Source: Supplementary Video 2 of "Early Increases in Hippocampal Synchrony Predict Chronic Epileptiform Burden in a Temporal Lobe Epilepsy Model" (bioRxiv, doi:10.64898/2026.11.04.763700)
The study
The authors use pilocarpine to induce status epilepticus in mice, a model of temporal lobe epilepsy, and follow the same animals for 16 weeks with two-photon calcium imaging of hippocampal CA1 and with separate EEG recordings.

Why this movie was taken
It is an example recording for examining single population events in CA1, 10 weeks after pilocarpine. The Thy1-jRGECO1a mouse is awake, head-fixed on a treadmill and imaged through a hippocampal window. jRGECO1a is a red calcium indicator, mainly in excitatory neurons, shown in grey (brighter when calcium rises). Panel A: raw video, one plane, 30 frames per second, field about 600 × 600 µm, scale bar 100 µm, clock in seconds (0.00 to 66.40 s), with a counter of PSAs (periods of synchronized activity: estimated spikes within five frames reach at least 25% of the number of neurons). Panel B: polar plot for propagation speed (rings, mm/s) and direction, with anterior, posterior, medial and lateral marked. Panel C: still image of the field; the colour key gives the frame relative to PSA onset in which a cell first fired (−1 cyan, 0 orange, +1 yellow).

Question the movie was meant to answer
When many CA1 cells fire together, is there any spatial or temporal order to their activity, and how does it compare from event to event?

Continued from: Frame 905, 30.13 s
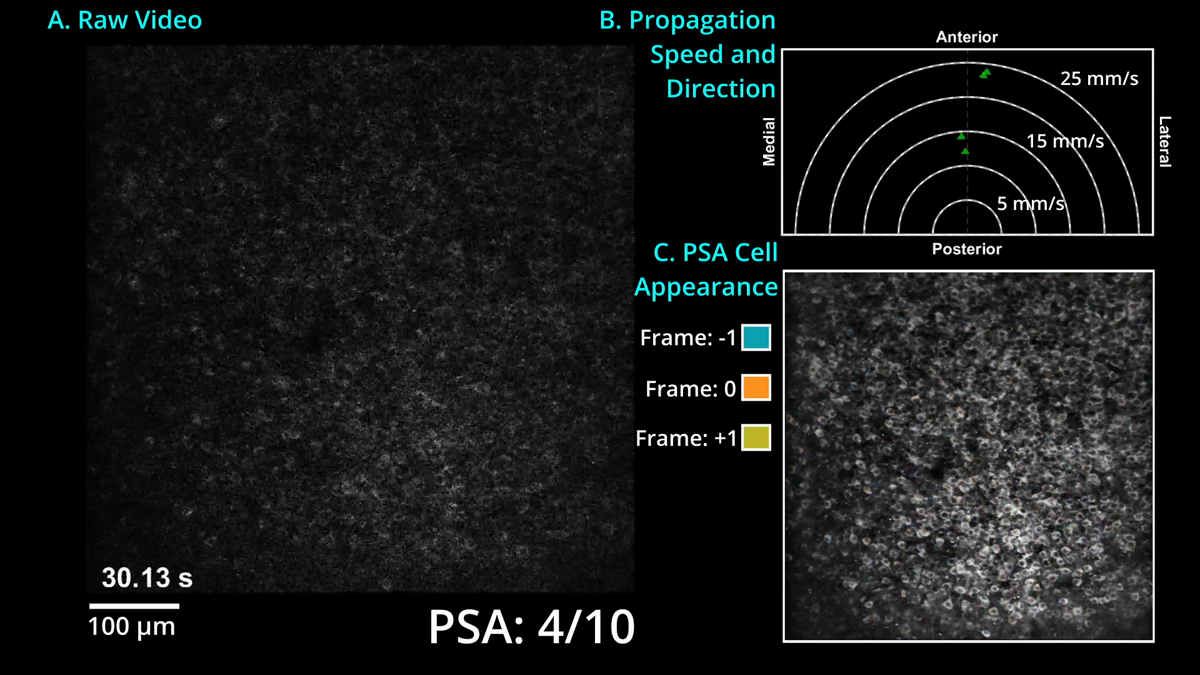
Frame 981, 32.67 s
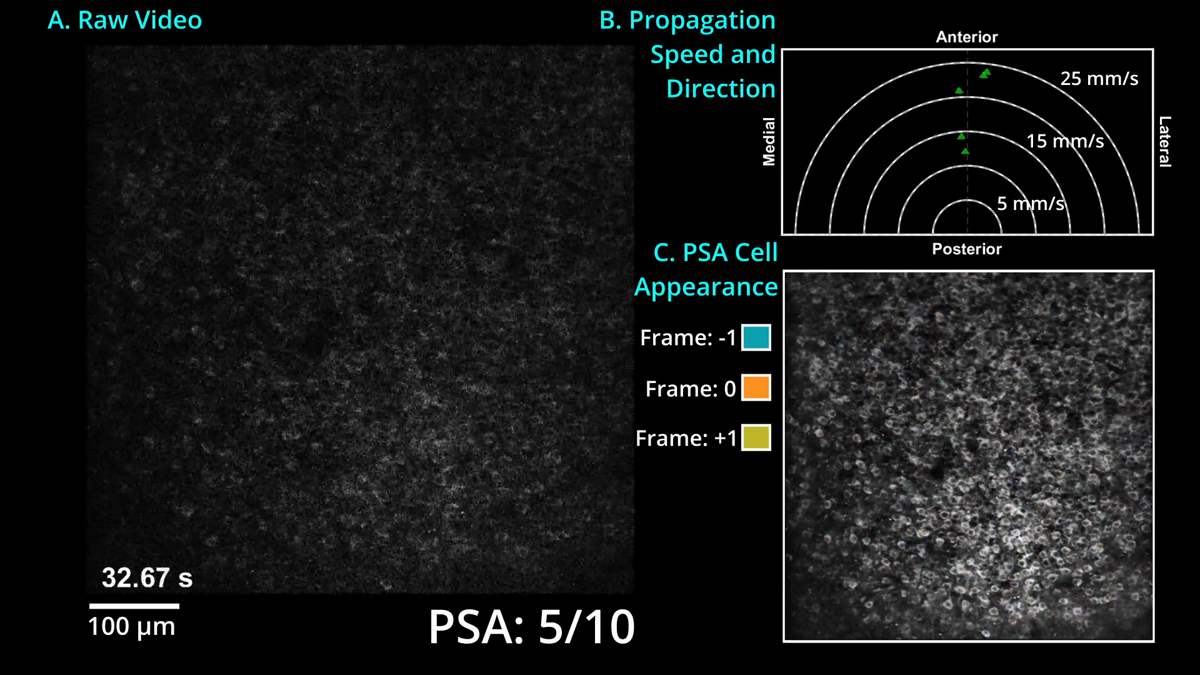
The CA1 network fires its fifth population event about 7 s after the fourth. Somata near baseline at 30.13 s are brightly calcium-loaded across the field at 30.27 s, lose most of that signal by 30.80 s and are close to baseline by 31.47 s. The small co-active set had dimmed about half a second earlier, so it was probably not the direct trigger.

The calcium signal shows the usual order: between 30.27 and 30.40 s posterior somata lose about half of their signal while the most anterior ones hold theirs, much as in the first event. The replayed map looks different, with early, middle and late cells intermingled over the field and fewer cells marked. However, the counter reaches 5 only at 30.53 s, about a quarter of a second after calcium has risen, whereas in the earlier events it changed with the rise or just before it. The map may therefore sample later spikes in the discharge rather than each cell's first recruitment, and it is weak evidence for a different order. The fit still points anterior, slightly medial, at about 21 mm/s, which agrees better with the calcium signal than with the mixed map.

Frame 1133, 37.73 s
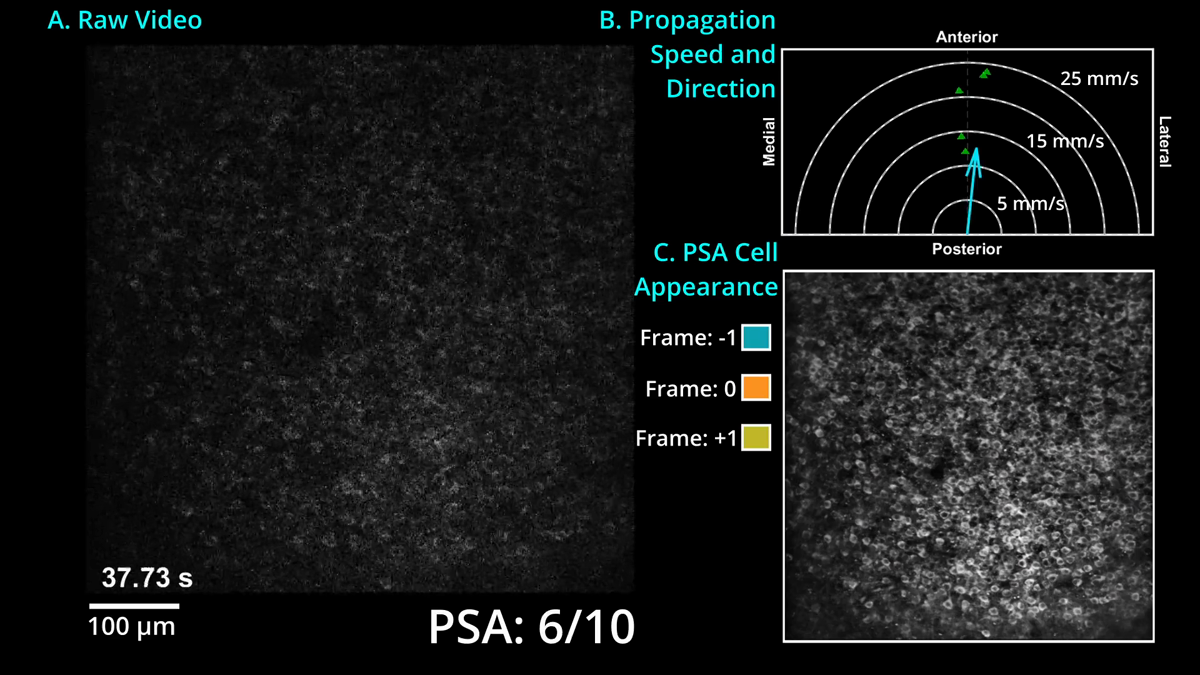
The CA1 network stays sparse for about 5 s and then begins its sixth population event. One anterior cell holds raised calcium at 33.47 s. From about 34.0 to 34.8 s members of the recurring co-active set, a posterior cell, two anterior neighbours and a lateral one, brighten weakly in turn or together. A different posterior cell near the medial side fires alone at 36.67 s and is fading by 36.93 s. After that no soma clearly stands out, so again there is no visible build-up across the layer. At 37.73 s the counter reaches 6 while most somata still look dim, as at the second event's onset, so the synchrony here rests on the authors' spike estimate. The fit again points anterior, slightly lateral, at about 12 mm/s, close to the first event.

The five gaps now run from about 5 to 8 s. Purely chance triggers should give some much shorter and longer gaps, so a loose recovery time may space the events. In slice work, recovery of CA3's recurrent glutamate synapses sets the pauses between bursts, a possible cause here, though CA3 is not seen and five gaps are few.

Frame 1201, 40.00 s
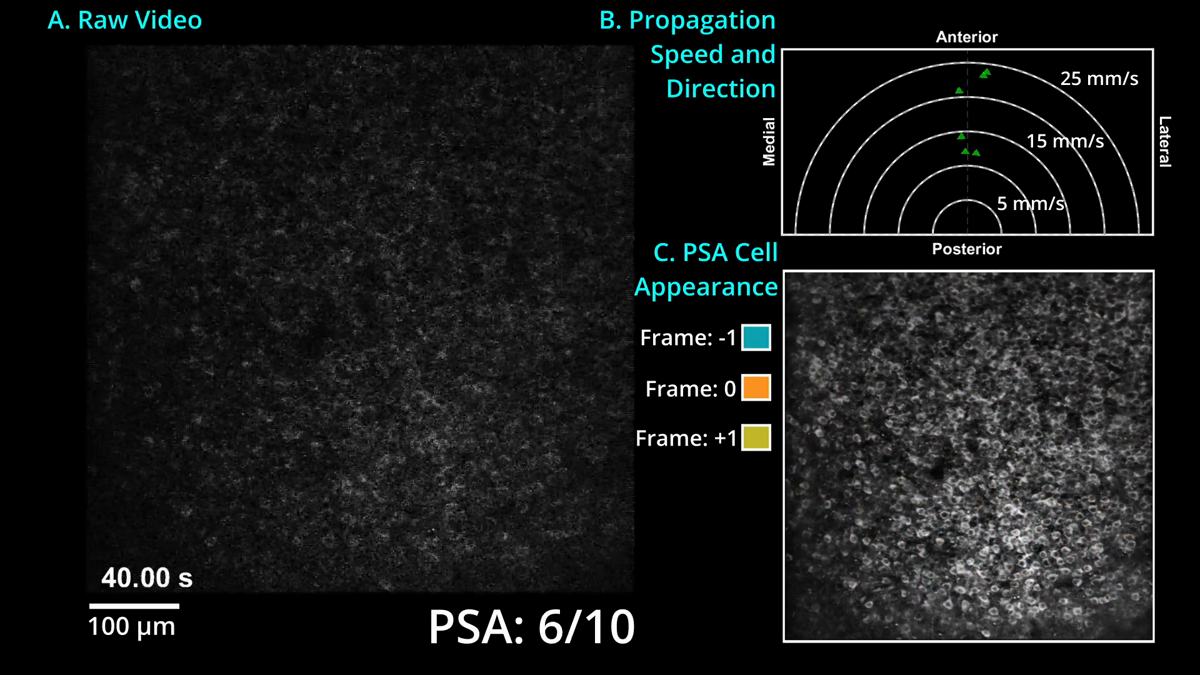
The CA1 network completes its sixth population event and returns to its sparse state. Somata are brightly calcium-loaded across the field by 37.87 s, confirming that 37.73 s caught the onset. They have lost most of that signal by 38.13 s, and almost none stands out by 39.20 s, so this was again a brief, self-ending discharge.

In the replayed map the usual spatial order is clear again. The earliest cells are scattered, with more in the central and posterior field; the next group packs the posterior third, and the late group fills roughly the anterior two-thirds. This boundary lies farther back than in the first event and is closer to the second. A travelling sweep or a nearly simultaneous volley caught mid-scan could each shift it.

Neighbouring somata are scanned almost together, however, yet some anterior cells lead their neighbours by one or two frames, 33–67 ms. Scan timing cannot explain that; it probably reflects differences in input or excitability, unless spike estimation misplaced them.

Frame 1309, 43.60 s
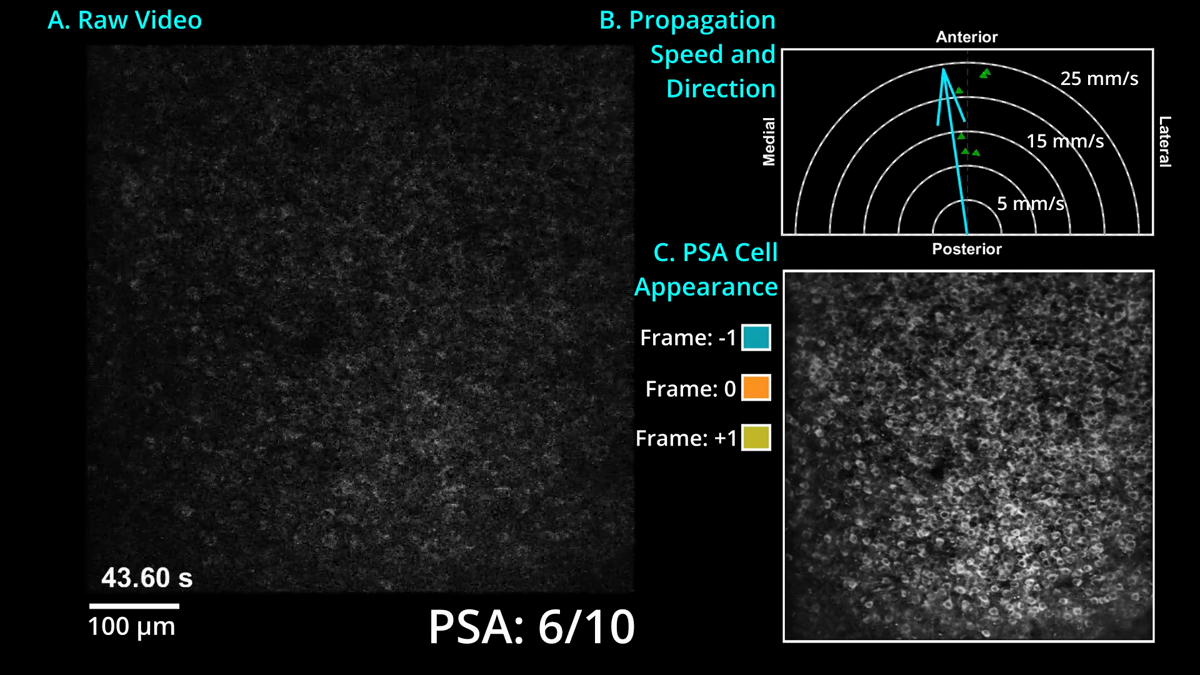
The CA1 network stays unsynchronized for about 3.6 s and is then caught at the very edge of its seventh population event. Single cells are active meanwhile: a posterior cell from 40.13 s, then members of the recurring co-active set at about 40.5–41.1 s and again at 41.7–42.3 s, strongest in the posterior pair, with the rest of the layer quiet. In one frame, at 42.93 s, many somata brighten very faintly together, about 3% of a full event, and this is gone by 43.07 s; it may be a weak shared volley that failed to ignite CA1, but one frame is thin evidence. By 43.60 s the layer is again near baseline, so no sustained build-up leads into the event.

At 43.60 s somata are still dim and the counter still reads 6, so the only sign of the event is the authors' fit, which has just appeared. jRGECO1a has not yet visibly responded, and recruitment cannot yet be judged. If this marks the onset, the gap is about 5.9 s, within the earlier range of roughly 5 to 8 s and consistent with a loose recovery time.

The fit points anterior, slightly medial, at about 24 mm/s. All seven directions now lie close to anterior, while speeds run from 12 to 24 mm/s, a spread of less than one frame in crossing time.

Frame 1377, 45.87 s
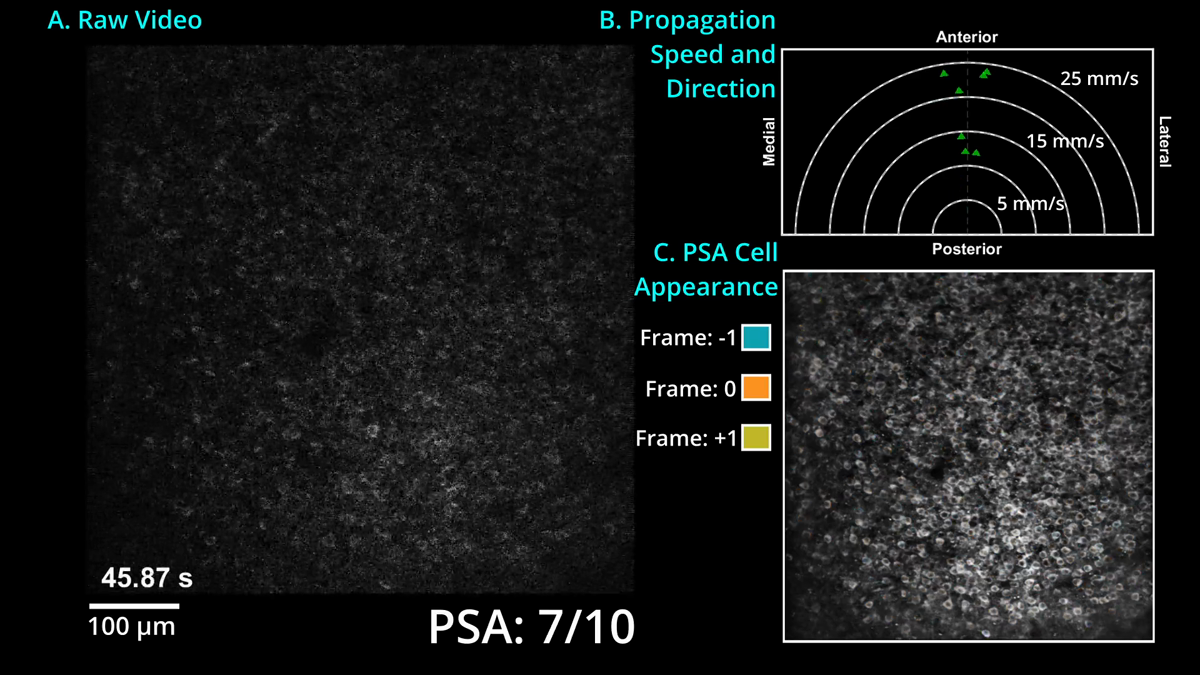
The CA1 network completes its seventh population event, confirming that 43.60 s caught the onset. jRGECO1a is bright in somata across the field at 43.73 s, has lost most of that signal by 44.00 s and is near baseline by 45.07 s, another brief discharge. Individual cells fire again from about 44.8 s, within roughly 1.2 s of the onset, and one posterior soma is strongest at 45.47 s and dimming by 45.87 s.

Recruitment is compressed this time. Early cells are scattered throughout, somewhat denser posteriorly; the next group already fills the whole field, and only a small late group remains, mostly at the anterior edge toward the lateral side. Most cells thus join within two frames, about 67 ms, consistent with a tight shared volley from CA3 or entorhinal cortex.

The third and fourth events had similar fitted speeds but larger late groups, so fitted speed does not say how tightly cells fire. A volley that begins near the start of a scan would also leave few cells for the last frame.

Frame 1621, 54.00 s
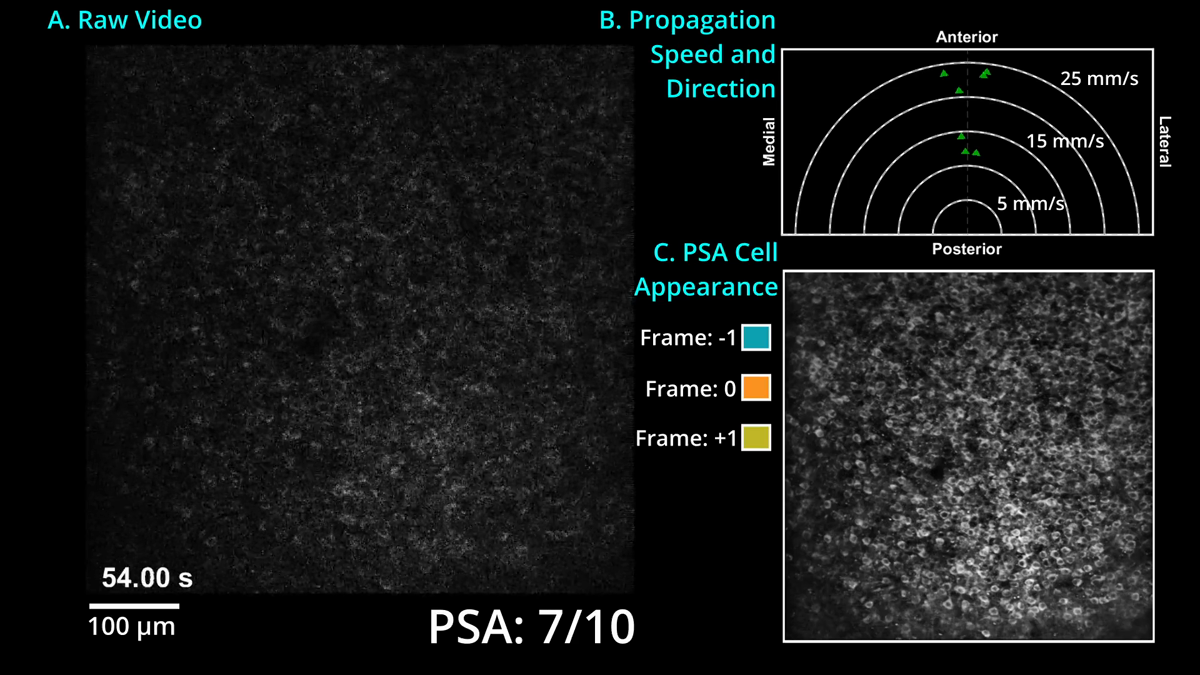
The CA1 network stays in its sparse state for the whole interval, with the counter still at 7. By 54.00 s at least 10.4 s have passed since the seventh event began, the longest gap so far. This weakens the idea that a loose recovery time alone spaces the events; something else must also decide when the next discharge starts. A chance trigger upstream is one possibility. Another is a change in behavioural state: in other work acetylcholine is high during running and suppresses sharp waves (PMC8064750), but this mouse's movement is not shown.

The long pause is far from silent. The recurring co-active set brightens together at 46.0–46.5 s, 52.5–52.9 s and 53.5–53.9 s, with a further posterior cell close to its posterior pair bright at 46.0–47.0 and 52.3–53.3 s, and a few of these cells are still slightly raised at 54.00 s. Different central cells fire around 50.9–51.3 s. Such long, repeated bouts in the same cells would fit sustained input during a behavioural state such as locomotion, though that is a guess. For almost all of this time they do not ignite the layer, so their firing is not sufficient for a population event.

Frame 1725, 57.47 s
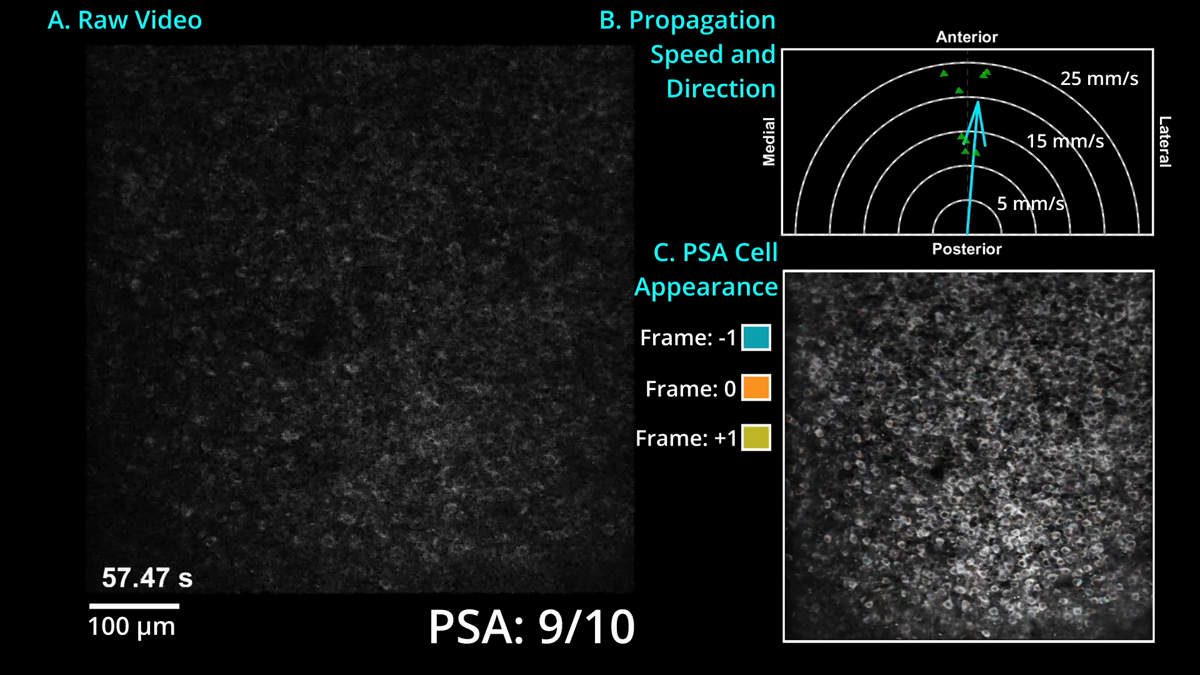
The CA1 network ends its long pause with an eighth population event, then begins a ninth only about 3.4 s later. This gap, the shortest so far, follows the longest, about 10.5 s, so any minimum recovery time must be shorter than 3.4 s. Triggers look variable, perhaps from fluctuating upstream drive or brain state.

The eighth event is caught mid-rise at 54.13 s, with posterior somata bright and the most anterior ones barely raised; calcium is high across the layer at 54.27 s and near baseline by 55.20 s. Early cells are scattered, the majority lie posteriorly and centrally, and late cells cluster anteriorly, with a fit straight anterior at about 14 mm/s. The small co-active set was firing only a few hundred milliseconds before, yet similar bouts earlier led to nothing, so it may have coincided rather than triggered.

Two cells, one central and one posterior, are bright from about 56.1 s. The central one holds high calcium for more than a second and has faded by 57.47 s, which implies sustained firing of that cell while its neighbours stay dim.

At 57.47 s somata remain dim, so the ninth onset rests on spike estimates. Its fit is anterior and slightly lateral at about 19 mm/s.

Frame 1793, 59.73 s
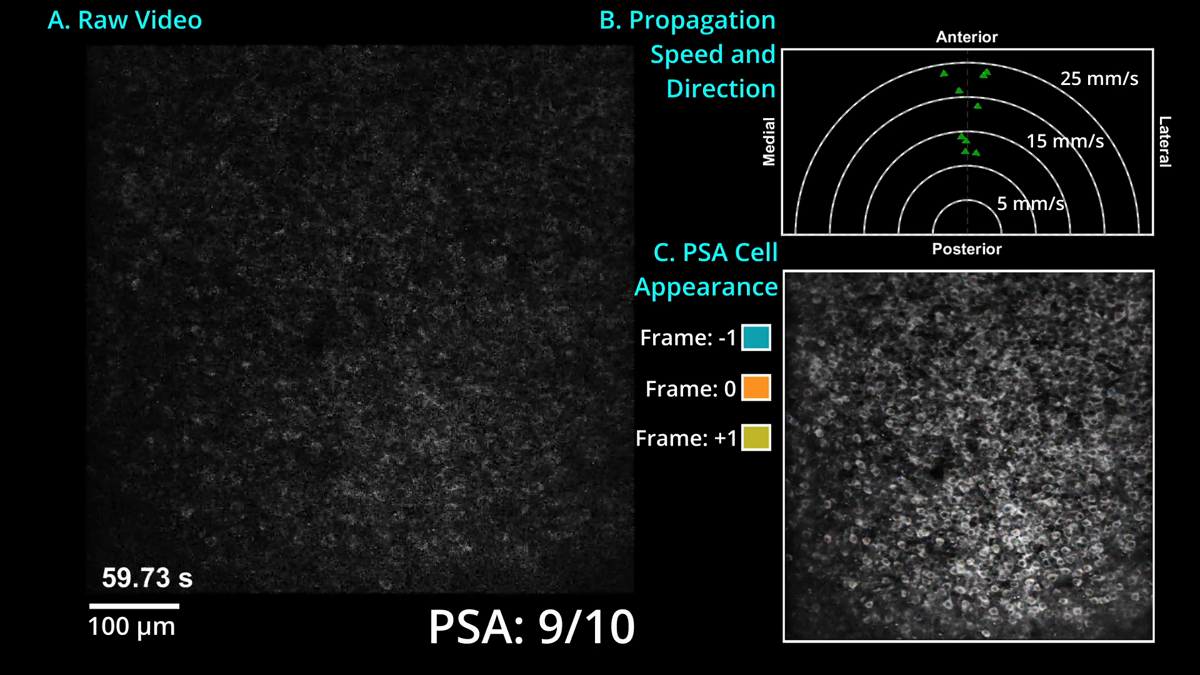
The CA1 network completes its ninth population event and returns to quiet. Calcium is raised across the layer at 57.60 s but is modest by 57.87 s and near baseline by 58.27 s, with the counter still at 9. The response is clearly weaker than the others: its highest sampled rise is under two-thirds of the eighth event's and about half or less of the rest, and the whole transient is also small, so a peak falling between sampled frames is unlikely to explain it. About as many cells are marked as in the other events, so each probably fired fewer spikes. Incomplete recovery after only 3.4 s could be the cause, but the eighth event, after the longest gap, was the second weakest, so the rule is not simple.

Recruitment is still widespread, so much of CA1 can evidently rejoin within that time. The earliest cells are scattered, with more in the central and posterior field; the majority then fill the posterior half, and late cells occupy most of the anterior field.

The boundary between the last two groups runs fairly straight across the mediolateral axis. A near-simultaneous volley caught partway through a scan would produce this, as would a real anterior sweep. The scattered early cells among late neighbours are harder to explain by scanning, and again suggest that input or excitability differs from cell to cell.

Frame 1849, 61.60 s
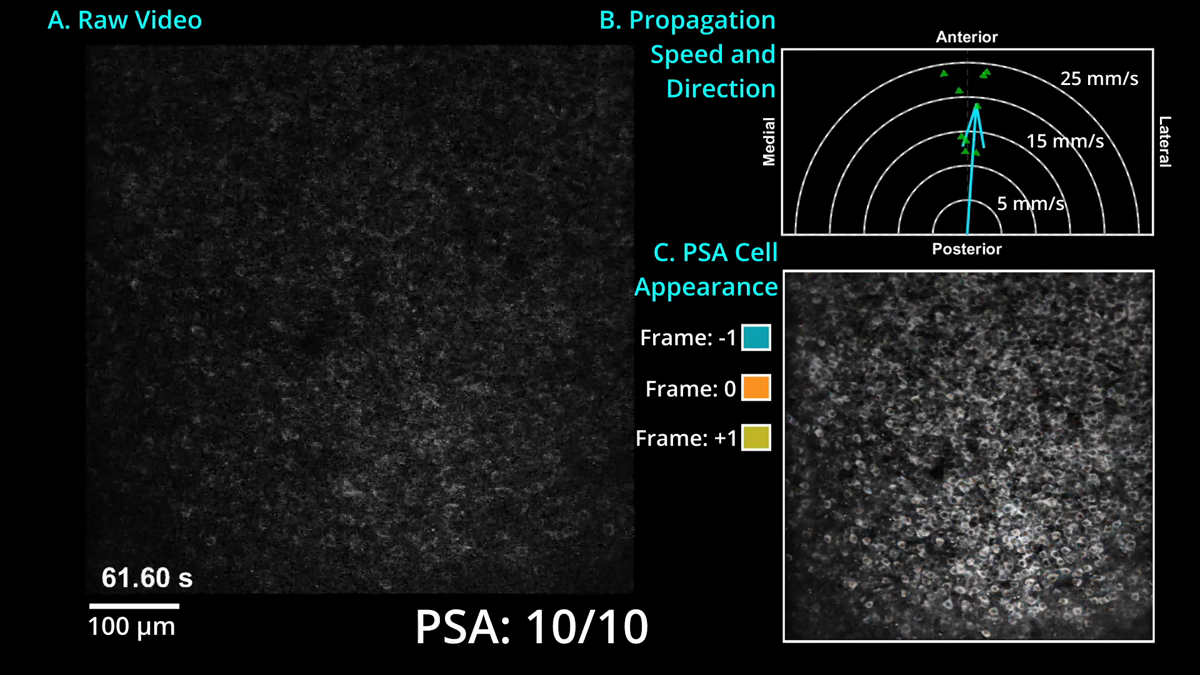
The CA1 network returns to sparse firing and is then caught at the onset of its tenth population event, about 4 s after the ninth began. A medial cell in the posterior half fires at 59.07 s. From about 60.1 to 60.9 s the recurring co-active set brightens once more, with cells in both the posterior and the anterior half, and has dimmed by about 61.2 s. Hardly any soma stands out at 61.33 s, so this small activity probably did not grow into the event. Some earlier events had no such bout in the second before them, and several bouts were followed by no event, so a trigger outside the imaged cells remains more likely.

At 61.60 s somata are still dim, so the onset again rests on the authors' spike estimate. The newly drawn fit is anterior, slightly lateral, at about 19 mm/s, nearly the same as the ninth event's.

Two short gaps, about 3 and 4 s, now follow the 10.5 s pause. This could be chance, or drive from outside CA1 may vary with brain state; so few gaps cannot tell.

